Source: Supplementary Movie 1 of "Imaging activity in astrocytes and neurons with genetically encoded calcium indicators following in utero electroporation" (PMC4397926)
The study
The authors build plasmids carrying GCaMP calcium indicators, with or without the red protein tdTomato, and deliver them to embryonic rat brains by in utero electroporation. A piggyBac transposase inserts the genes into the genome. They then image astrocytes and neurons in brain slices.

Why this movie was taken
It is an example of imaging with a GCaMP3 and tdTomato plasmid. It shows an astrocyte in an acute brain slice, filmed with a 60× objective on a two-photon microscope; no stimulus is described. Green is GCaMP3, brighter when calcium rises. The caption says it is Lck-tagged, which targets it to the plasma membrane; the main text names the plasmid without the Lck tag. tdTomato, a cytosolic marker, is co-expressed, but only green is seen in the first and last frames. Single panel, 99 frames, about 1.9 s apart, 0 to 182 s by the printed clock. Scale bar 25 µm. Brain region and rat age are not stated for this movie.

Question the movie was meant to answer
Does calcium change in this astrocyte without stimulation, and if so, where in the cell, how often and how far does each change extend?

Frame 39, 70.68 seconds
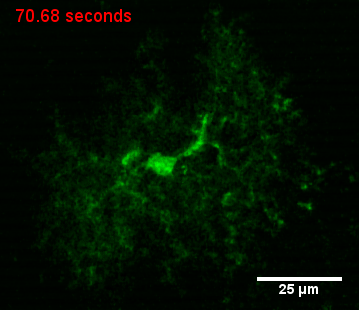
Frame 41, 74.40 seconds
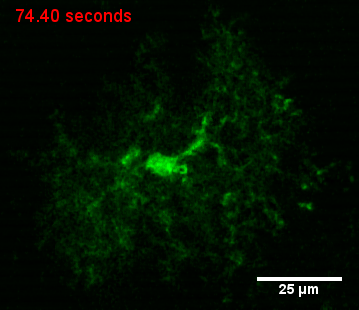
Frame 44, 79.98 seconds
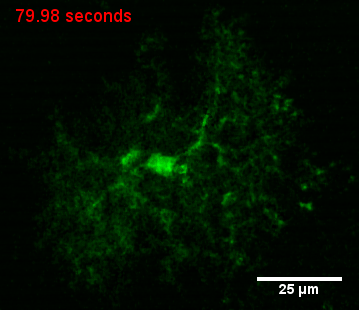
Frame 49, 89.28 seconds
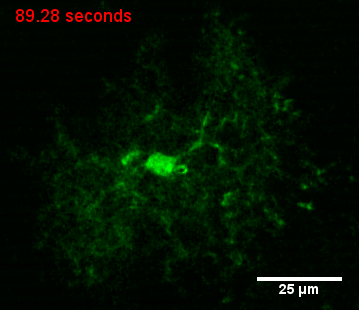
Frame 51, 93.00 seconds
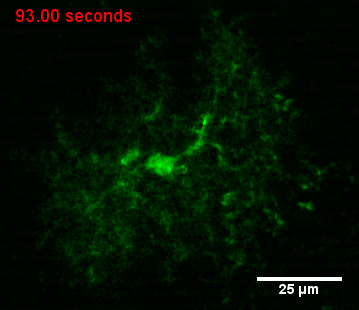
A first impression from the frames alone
The soma responds after a tiny loop but usually ignores the much larger branch. Frames and notes: all four somatic rises that begin during the movie (peaks near 76, 89, about 141 and 154 s) follow a loop rise by one or two frames. The 89 s rise comes while the branch is quiet. Large stem rises at 39-41, 50, 59-63 and 93-104 s evoke no somatic rise. Only the 70 s stem rise is followed by one, and the loop was active then too. The spot 9 µm from the soma holds a plateau for about 17 s, also without a somatic response. By volume alone, the branch should deliver more calcium or IP3 than the loop. Inference: the loop may be a privileged entry to the soma (continuous endoplasmic reticulum, dense IP3 receptors or a short stalk), or loop and soma may share a trigger such as one neurite contacting both. Four pairs, one of them weak (7-9%), is a small sample.

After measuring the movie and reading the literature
Tiny loop brightens before three cell-body signals
In one rat astrocyte, three of four calcium rises in the cell body came one or two frames after a rise in a tiny loop or its stalk touching it, while three of the four rises that reached the base of a bigger branch had no cell-body response; what causes this is untested.

An astrocyte's cell body often stays quiet while its processes flicker with calcium. The reader proposed that here a tiny loop touching the soma, and not the larger branch, decides when the soma responds. Deciding that needs faster volume imaging, uncaging or ablation, none available, so the cause is untested.

The order of events is largely real. The soma rises at frames 41, 49, 74 and 83, three times by about 20% and once by 6%. The loop or its stalk leads in three of four. In the first, loop, stalk and soma light at 39, 40 and 41; in the last, loop and stalk lead by one frame. In the second only the stalk steps up first, because the loop was already bright. In the third, weak event all rise together. Five branch rises were counted. One stayed distal; of the four that reached the branch's base, three had no somatic response and one, with the loop also active, did. The failures fade near the soma edge.

A field-wide test added on review asks whether any place anticipates the soma as well. The best pixel lies in the loop, corrected p=0.01. Against this, a continuous test gives 0.11, and when all four events must show a lead the loop is not special.

Several measurements oppose a privileged entry. The loop stayed raised for some 69 s with only three brief somatic rises, and small loop or stalk steps at 21, 25, 26 and 97 gave no detected one. The soma was already high in frame 1 with the loop near baseline, though that rise began before recording. At frame 82 a patch 15 µm away lit in the loop's frame, as a shared trigger would do. The loop's relative rise is larger than the branch's, and the branch's summed change is only about twice the loop's, so proximity and amplitude may suffice.

Neither other movie can test it; Movie 2 shows no leading process at 2 s sampling.

The paper reports none of this: the caption mentions frequent local events, and Figures 1 and 4-7 plot no trace of this cell. Conditional process-to-soma spread is established, nearest in PMC11649242. Whether particular processes count more is called unclear in a recent Perspective. What remains new is one cell in which one perisomatic process anticipates most somatic rises: suggestive, not evidence for a gate.

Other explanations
(a) Shared trigger, or an out-of-plane source reaching loop then soma. For: a patch 15 µm away lights in the loop's frame at 82; event 3 is simultaneous; at 39-41 stem, loop and spot are all active, and the stem rises with or before the loop. Against: same order in three events. 0.35.
(b) Privileged loop-to-soma entry (continuous ER, dense IP3 receptors), the reader's idea. For: stem failures beside loop successes. Against: 69 s of raised loop mostly without soma; no structural data; proximity suffices. 0.12.
(c) Chance. For: few events; continuous test p=0.11; fails if all four events are required. Against: field-corrected p=0.01. The lag and onset frames were set after seeing the data. 0.05.
(d) Loop moving into focus, or optical bleed. For: the loop is nearly invisible when dim and its outline differs between episodes. Against: no drift, lit centroid stable near (183,169), the far side of the soma rises too. 0.03.

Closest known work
Nearest: PMC11649242 (opened in passages): mouse cortex in vivo, evoked rises begin in the arbor and reach the soma only when over about 23% of it is active, IP3R2 needed for the surge. Same: process before soma, much process activity stays outside it. Differs: fraction-of-arbor rule, sensory stimulus; here the in-plane predictor is one small process, unstimulated.
PMC11089000 (passages): centripetal, conditional spread to the soma in awake hippocampus, dependent on arousal and history; whole-cell averages, not branch by branch.
PMC7170846 (passages): loop-like astrocyte structures; passage between nodes depends on shaft width; sequence could also be external sequential activation. Nothing on a loop at the soma.
PMC6284150 (passages): model of process-to-soma spikes with shared ER and correlated input.
PMC13330710 (passages): Perspective stating that whether specific domains contribute more to somatic responses is unclear.
Left as new: one identified perisomatic process that anticipates the soma beside a stem that mostly does not, in one cell.

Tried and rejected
Drift, frozen frames (frame differences 3.97-5.16) and saturation (at most 7% of soma pixels at later peaks, 18% at frame 1) rejected as causes. Bleed rejected by the far-side soma traces. A wave across the soma was sought and not resolved. Whole-movie pixel lagged correlations had noise maxima as high as the loop, so they neither support nor exclude it. Earlier wording that four stem rises reached the soma's edge is withdrawn: the rise at 28 stayed distal. Control that the path measurement can see entry: at 41 calcium is seen in the stem base and soma together, though its direction there is unresolved.

